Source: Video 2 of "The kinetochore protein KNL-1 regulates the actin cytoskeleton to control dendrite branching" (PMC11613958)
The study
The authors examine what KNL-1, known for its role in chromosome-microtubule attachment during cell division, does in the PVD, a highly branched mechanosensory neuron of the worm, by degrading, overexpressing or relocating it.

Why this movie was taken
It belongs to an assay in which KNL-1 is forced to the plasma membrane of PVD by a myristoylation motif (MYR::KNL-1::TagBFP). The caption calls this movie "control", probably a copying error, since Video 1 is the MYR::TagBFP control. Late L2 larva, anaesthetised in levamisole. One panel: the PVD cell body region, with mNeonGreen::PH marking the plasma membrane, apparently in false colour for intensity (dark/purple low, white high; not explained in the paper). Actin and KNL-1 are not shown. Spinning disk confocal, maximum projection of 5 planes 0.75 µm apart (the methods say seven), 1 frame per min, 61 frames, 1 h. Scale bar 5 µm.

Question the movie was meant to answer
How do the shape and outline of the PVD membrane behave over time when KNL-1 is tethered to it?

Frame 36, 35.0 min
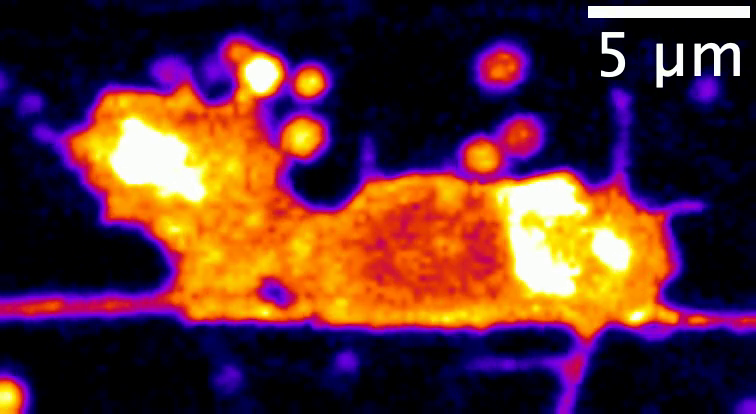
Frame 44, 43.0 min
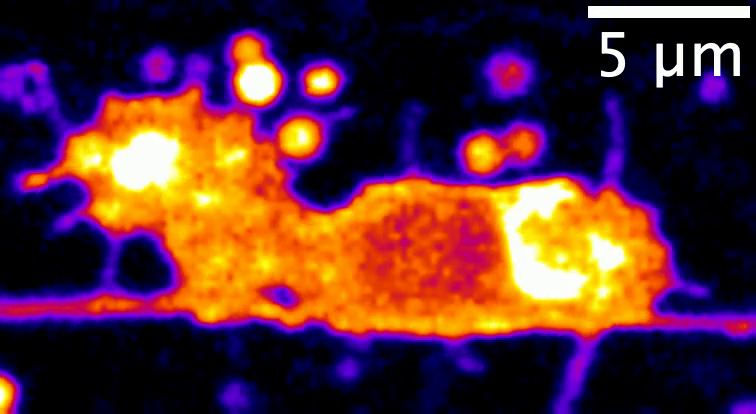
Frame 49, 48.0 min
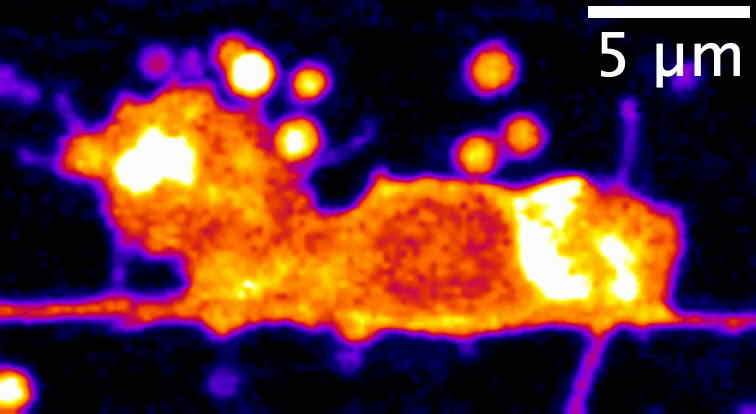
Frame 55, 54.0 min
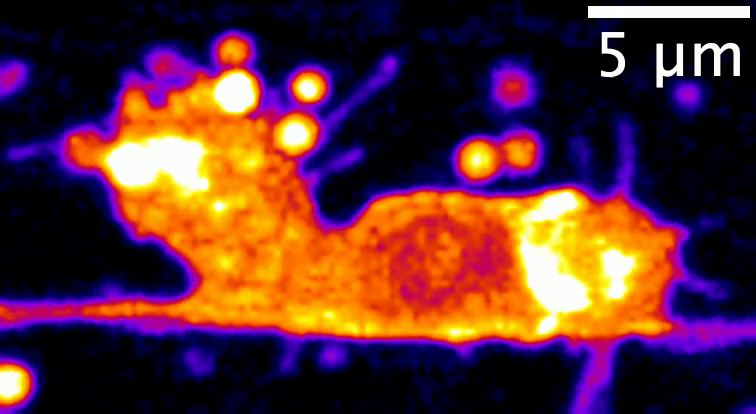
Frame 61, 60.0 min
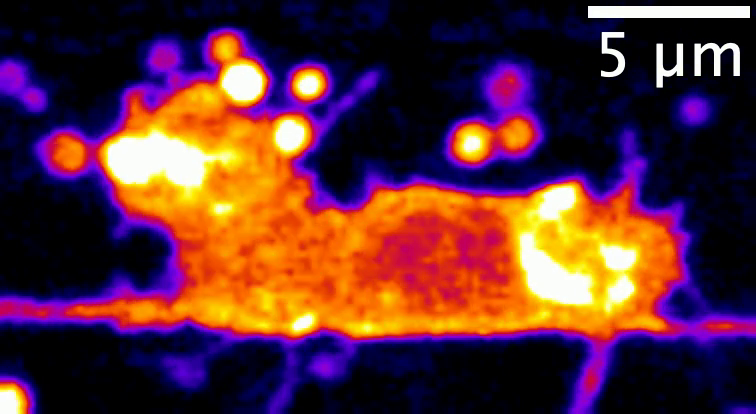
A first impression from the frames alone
Internal PH-rich membrane turns and extends toward the knob before and during its formation. The frames show the saturated compartment as an oblique mass with a tail pointing into the cell (0-35 min), then compact and round (37-44 min). A separate bright patch sits in the cone at 41-46 min. From 46 min the mass lengthens along the axis of the knob, and its outer end lies at the neck by 51-60 min. It looks larger at 53-60 min than at 37-44 min although the cell body fades slightly, so fading alone cannot explain the change. Inference: an internal or folded membrane store is polarised toward the protruding site, perhaps feeding it or being pulled by the cortex there.

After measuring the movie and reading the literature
A bright membrane mass swings; the edge retreats
In one worm neuron with KNL-1 forced onto its membrane, a bright membrane-rich mass lost its slanting shape and ended up level with a new round knob, mostly because the cell's edge drew back beside it and hardly because the mass reached outward.

One limit comes first. This is one mass and one knob in one cell, in one channel, and no second MYR::KNL-1 movie is available. Whether the turn and the knob are linked, and what the mass is, cannot be tested here.

Forcing KNL-1 onto the PVD membrane makes actin-rich clusters that sprout filopodia; the paper describes KNL-1 foci in them surrounded by actin and membrane. The far lobe here looks like such a cluster (inference). The question was whether its bright mass turns and reaches toward a knob that later buds from the lobe.

The turn is seen. After undoing the false colour, the axis is below 15° in 20 of 20 frames from 41 min, against 0-2 of 41 earlier, by four measures. The mass compacts from 3.3 to 2.4 µm and then lengthens to 3.4 µm. Lobe signal above background rises while the body hardly changes, so fading is not the cause, although clipping limits this number.

The reaching is mostly absent. From 41-45 to 53-60 min the core's inner edge moves 0.52-0.58 µm into the cell at three of three thresholds. Its outer edge moves 0 to 0.2 µm outward, with two of three thresholds showing the small advance. Meanwhile the lobe's flanks, measured away from the knob, retreat by 0.7-1.0 µm. So the mass meets the neck chiefly because the edge draws back. That retreat runs through the whole hour, so it is not tied to the knob, and the knob's own tip does not clearly retreat.

Other facts weigh against a tidy story. Separate inner spots appear in 20 of 41 frames before the turn, so a single tail-shedding event is doubtful. A bright bridge joins the cone patch to the mass at frames 47-48, which supply or retrieval would both predict. Yet the patch fades, the knob stays dim, and earlier outer-side patches exist.

The turn coincides with the cone at 40-41 min and comes about 7 min before the protrusion is large; with one event this is suggestive only. The control's crescent keeps its direction but has no knob.

I favour a remodelling core beside a retreating edge (about 60%). Golgi, other internal membrane and folded surface remain possible. The paper shows this mass in a still and plots protrusions only at the opposite end. The nearest opened outside paper describes contents polarising before exopher budding, but there contents enter the bud. Unsaturated z-stacks with Lifeact, KNL-1 and a Golgi marker over many knobs would settle it.

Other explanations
R1. Store polarises toward and feeds the knob. For: turn about 7 min before the large protrusion; patch peak at 41-44 min; bridge at frames 47-48; about 0.2 µm outward advance in 2 of 3 thresholds. Against: most lengthening is inward, the knob stays dim, lobe signal above background rises rather than drains. About 12%. Small transport is untested.
R2. Pulled by cortex at the knob. For: end-on alignment, small advance. Against: advance is much smaller than the flank retreat of 0.7-1.0 µm. About 8%.
R3. Folded or ruffled surface membrane in projection (an identity rival). For: ruffled outline, maximum projection. Against: one compact mass for 60 min. Not excluded; about 25%.
R4. Golgi or recycling compartment (identity rival). For: PH-bright perinuclear crescent in the control. Against: far mass about 8 µm from the nucleus centre. No marker; about 30% for some contribution.
R5. Focus, drift or clipping. For: granules drift, mass saturated. Against: same turn under four measures, block-registration shift at most 0.25 µm. About 5% for the turn; may affect brightness and the 0.2 µm advance.
R6. Early exopher-like budding. For: round necked knob. Against: the mass does not enter it, no release seen, L2 larva. About 5%.
R3 and R4 overlap with the explanations of motion, so figures do not sum to 100.

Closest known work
Nearest, PMC11613958 (source, opened): clusters with membrane and KNL-1 foci, and a still of apparently this cell. Left as new: the interior mass followed over time in 1 cell (axis change, inward lengthening, edge retreat), with no mechanism.
Nearest outside it, PMC10366101 (opened at passages): C. elegans touch neurons, "cellular contents can polarize" before a soma bud forms an exopher. Same: internal contents and a soma bud. Differs: adult proteostressed neurons, contents carried out; here the mass does not enter the knob.
PMC4578882 (opened at passages; no match for Golgi-position terms): RAB-10 membrane supply in PVD dendrite growth; no turning toward a protrusion in the passages read.
PMC11238089 (opened by keyword only, no match).
PMC5201024 (abstract only): Golgi reorientation in migrating cells.
PMC10023159 (abstract only): exopher fate.

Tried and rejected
- Saturated-only outline: angle jumps to 80-90° at 22 and 34 min when the mass is nearly round, so other measures were added.
- Nucleus centroid as sole reference: noisy by about 0.5 µm; five alignments compared.
- Right-hand mass as internal control: its mask merges with a neighbour in many frames, unusable.
- Lobe outline angle: jumps as the knob enters or leaves the mask.
- My first lobe-edge measure depended on a shape opening that could discard the knob; re-tested with four sizes and with flanks away from it, and the retreat stayed.
- My claim that the outer end was stationary: narrowed, as 2 of 3 core thresholds show about 0.2 µm advance.
- My claim that the tail was shed at 41 min: weakened, as separate inner spots occur in 20 of 41 earlier frames. Opening away thin arms still gave the change at 41 min, with a noisy angle near round shape.
- Two runs of this test failed (a check error, a check no output) before a check.
- Literature search for PH- or PIP2-positive internal vacuoles: no matching case in the openings.

